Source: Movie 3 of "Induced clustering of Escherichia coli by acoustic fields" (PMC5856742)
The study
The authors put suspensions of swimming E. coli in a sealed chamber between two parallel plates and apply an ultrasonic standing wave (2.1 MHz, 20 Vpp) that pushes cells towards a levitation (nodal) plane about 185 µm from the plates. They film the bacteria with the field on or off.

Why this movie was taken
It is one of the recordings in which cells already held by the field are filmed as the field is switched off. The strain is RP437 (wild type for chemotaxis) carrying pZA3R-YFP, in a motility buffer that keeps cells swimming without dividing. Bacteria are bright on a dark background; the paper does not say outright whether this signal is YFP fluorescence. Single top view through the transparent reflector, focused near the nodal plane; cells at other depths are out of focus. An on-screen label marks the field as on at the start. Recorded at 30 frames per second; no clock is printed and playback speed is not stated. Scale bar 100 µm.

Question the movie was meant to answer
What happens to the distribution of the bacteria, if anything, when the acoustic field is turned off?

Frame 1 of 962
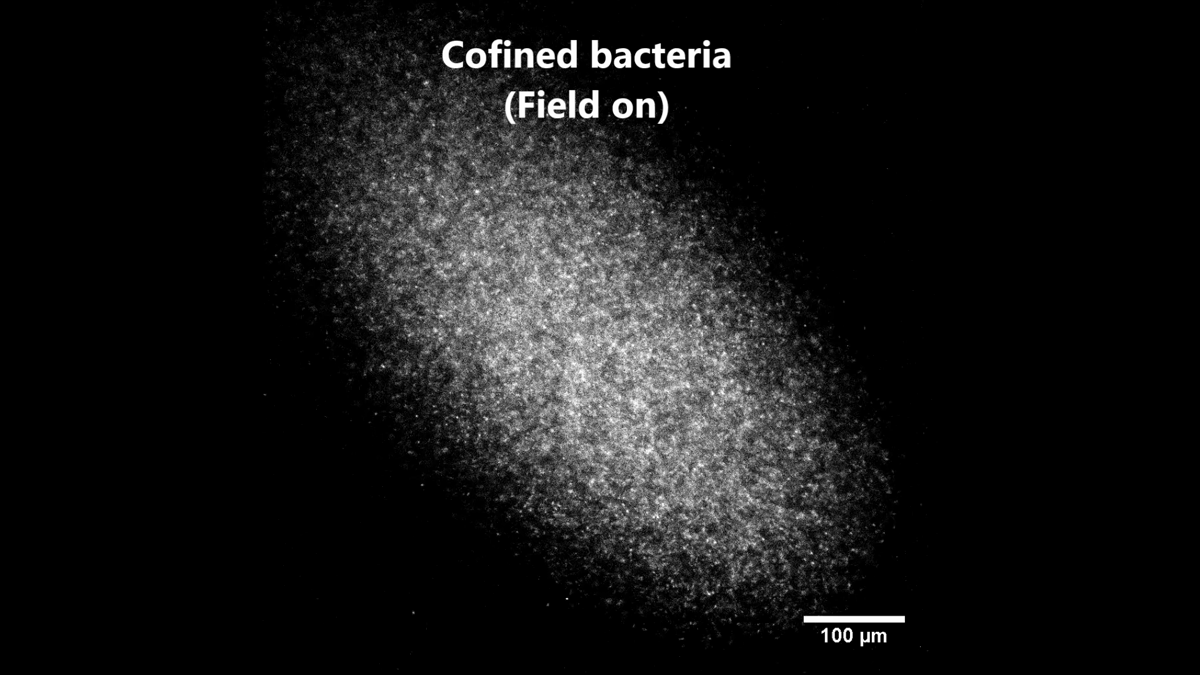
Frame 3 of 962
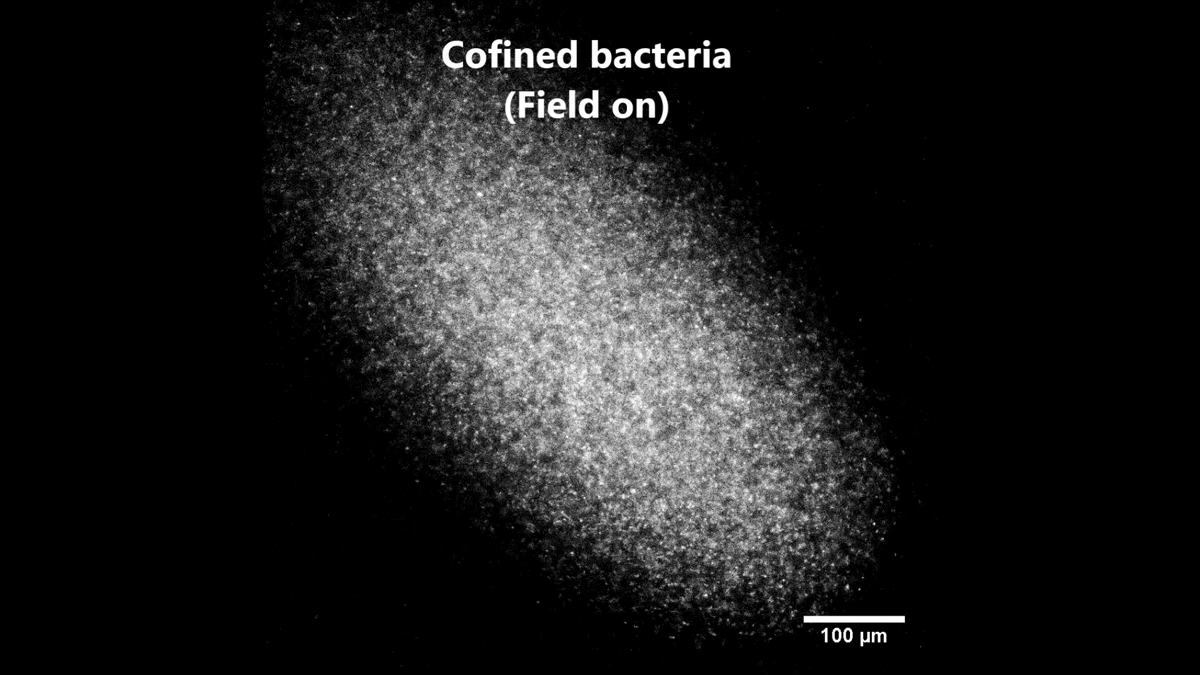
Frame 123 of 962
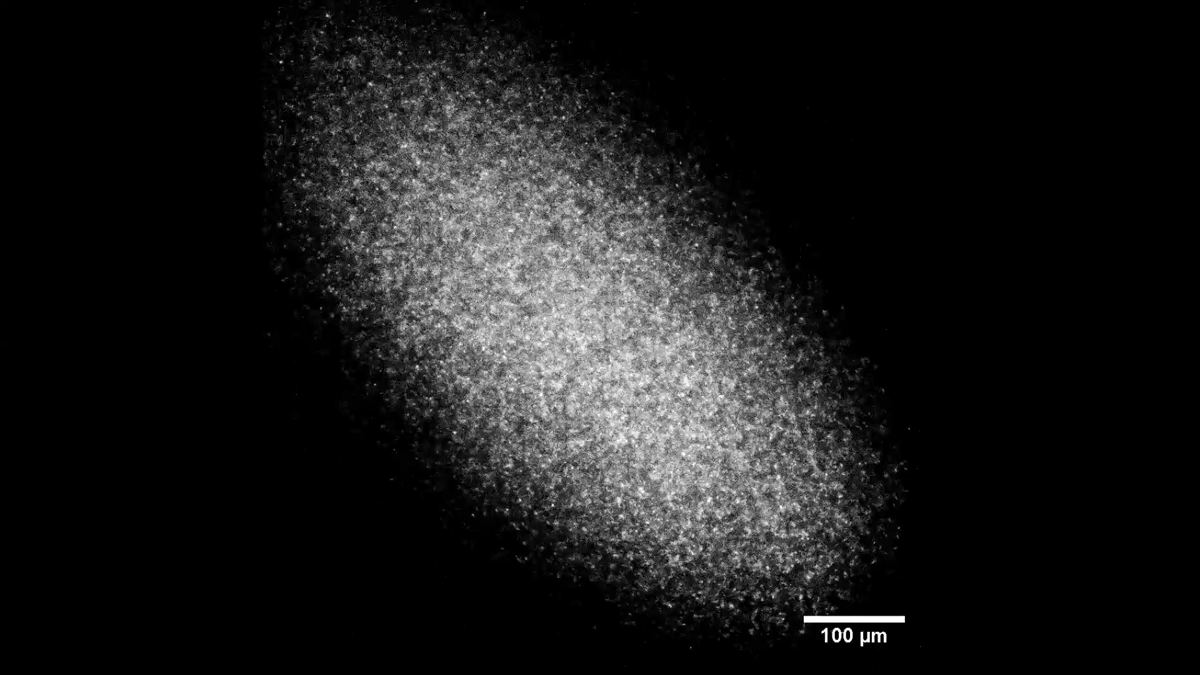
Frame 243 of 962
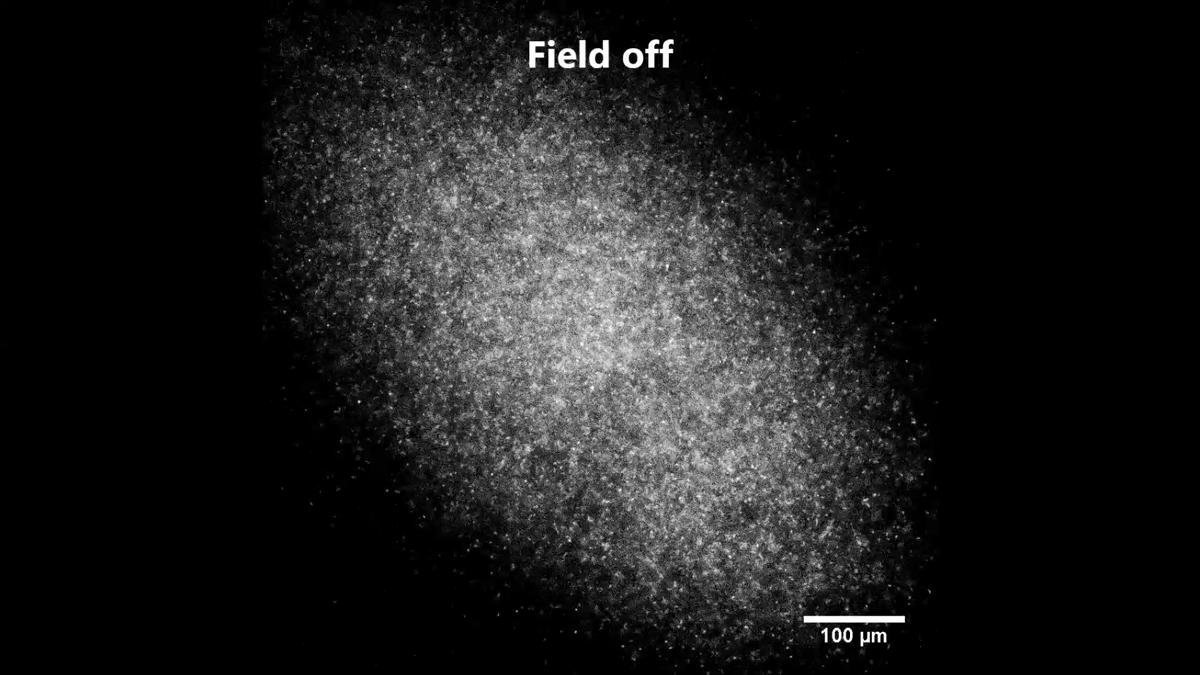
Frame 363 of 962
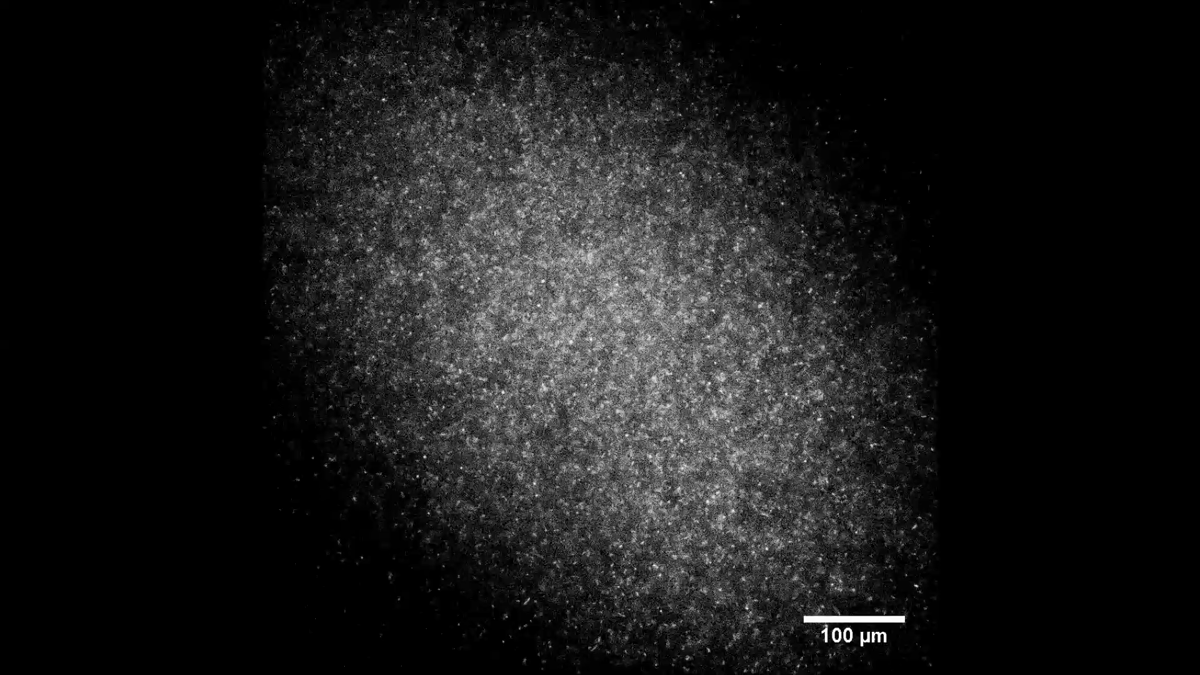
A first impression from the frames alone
Cells briefly self-pattern after release: dense and sparse patches appear, seem to coarsen, then smooth out. Under the field the core is fairly even. By frame 138 it has a coarse bright/dark grain. By frame 165 it is broken into dense bands and sparse gaps tens of micrometres wide, and by frames 193-220 only broader contrasts remain. Earlier notes put the peak about 1.2 s after release at real-time playback, with twice the field-on contrast and a persistence over half a second. Independent random swimmers should only smooth density, so a transient rise in contrast needs another process. The growth in patch size is judged by eye from these frames and was not measured. Inference: a dense layer of pusher swimmers, possibly pre-aligned by the acoustic field, may become unstable and swim collectively once confinement ends. Alternatives are decaying streaming that folds the layer, or buckling or sinking of a layer denser than the buffer, which would look like patches in a single focal plane.

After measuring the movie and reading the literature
Released bacterial layer briefly breaks into patches
When the sound holding a thin layer of swimming bacteria is switched off, the layer in this movie breaks for about a second into dense and sparse patches whose spacing grows from tens of micrometres to nearly 100 micrometres before they fade; a second released layer breaks up more strongly and goes partly out of focus, and the cause is still untested.

When the sound holding this layer of swimming E. coli is switched off, independent swimmers should simply loosen and spread. Instead the core becomes patchy for about a second. The cause cannot be settled from these files: they hold no release of immotile cells or beads, no z-stacks and no density series.

The first reader's observation is confirmed. Fine contrast peaks at 1.24x field-on about 0.45 s after release, ~40 µm structure at 1.32x at about 0.6 s, and ~85 µm structure at 1.72x at about 1.15 s (1.9x against the frames just before release), mostly fading by frames 285-309. Larger scales peak later, so the coarsening is now measured, in this one movie. Coarse patches also outlive field-on fluctuations. Brightness is nearly constant and fine detail is not lost, which argues against a display or global focus artefact.

At least part of the patchiness looks like redistribution in the plane: regions brighten where measured flow converges, r -0.54 against about -0.1 in equal field-on windows. This is not exclusive. Some short field-on windows reach -0.30, and the link persists at about -0.35 while patches fade. Two results speak against clear collective swimming: velocity correlation rises only to +0.07 after mean expansion is removed, and residual speed does not increase.

Patches appear in two of three release events. In Movie 2 a brighter cluster shatters within 0.3 s, coarse contrast reaching 4.1x, with parts folding out of focus. In Movie 4, after about three hours of confinement, coarse contrast changes little for two seconds, then the layer sinks and blurs. Sinking therefore looks too slow and streaming should die in milliseconds (estimates), although the drift takes half a second to decay. A motility-driven instability of a dense layer is the best reading, at about 60%; bending through focus remains the main rival.

The source paper pictures the strong case in Fig 4A and calls it 'swarming-like', yet says this movie spreads 'smoothly'. Its ring averages would hide patches. The nearest outside paper is the explosive instability of dense bacterial droplets on release (PMC5883006); acoustically released Janus crystals also explode (PMC4792924). What is left as new is modest: internal patches in a wall-free layer, with a measured small-to-large progression that corrects the paper's description of this movie. Release of immotile cells or beads at matched density, with fast z-stacks, would decide the cause.

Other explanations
1. Bending of the layer through focus. Movie 2 clearly does this: smooth bright lobes beside sharp ribbons, fine contrast down to 0.44-0.48 by frames 124-130. In Movie 3 fine contrast does not drop below field-on and brightening goes with convergence, so it is at most partial; but after release brighter patches have lower relative fine contrast (r from +0.1 to about -0.3, the same sign as Movie 2), which fits defocus as well as stacked cells. Bending may be the out-of-plane form of the same instability. About 20% as the main cause in Movie 3.
2. Sinking or overturning of a dense layer. Inference: a 10 µm layer at 10% cells (assumed) gives at most ~0.1-1 /s, against an e-folding of ~0.07 s in Movie 2. Movie 4 sinks over seconds. Movie 3 itself is slower (~0.5-1 s), so this is excluded less firmly there. About 7%.
3. Decaying streaming or a switch-off flow. Viscous flow in a 370 µm gap should die in ~15 ms (inference), but the measured drift takes ~0.5 s to decay, so it is not fully excluded. About 8%.
4. Crowded packing relaxing to ordinary random density noise. It would raise contrast and leave it up; contrast mostly falls back. The late level ~1.1-1.2x of the immediate pre-release value could be this. About 4%.
5. Display, focus or splice artefact. About 1%.

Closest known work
PMC5883006, Instability of expanding bacterial droplets (opened, read in part), nearest outside paper: dense B. subtilis droplets held by a rotating particle 'explode' (shown 1 s after rotation stops); lower rotation frequency tames it to uniform expansion; attributed to swim pressure and nematic order. Same: sudden release of a confined dense motile layer gives a fast instability. Differs: interface fingers in a layer near a free surface, vortex alignment, little vertical modulation.
PMC5856742 (source, opened): the strong case is pictured in Fig 4A; the present case is called smooth and nothing is measured.
PMC4792924, Acoustic trapping of active matter (passages read): Janus-particle crystals explode outward when an acoustic trap is switched off; no patches or coarsening in the passages read.
PMC7419309 and PMC9617906 (abstract openings only): magnetotactic plumes; active gel bending or buckling. Theory of unstable pusher sheets is recalled only; searches here did not retrieve it.
Left as new: internal patches in a wall-free layer, and their measured small-to-large progression in one movie.

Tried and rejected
Two early scripts gave no output, presumably memory or time limits, and were rerun smaller. Velocity correlation as evidence of collective swimming: the raw rise (to 0.21) mostly vanished after removing linear expansion, and residual speed did not rise, so it is not claimed. Local sharpness against brightness as a test of bending: ambiguous. Global focus shift: rejected because fine contrast rises. Movie 4 as a repeat: rejected, since its contrast rise is slow and comes with defocus. The convergence test was not run on Movie 2, whose frames go out of focus and are kept only every third. The larger velocity correlation after frame 259 was not pursued.

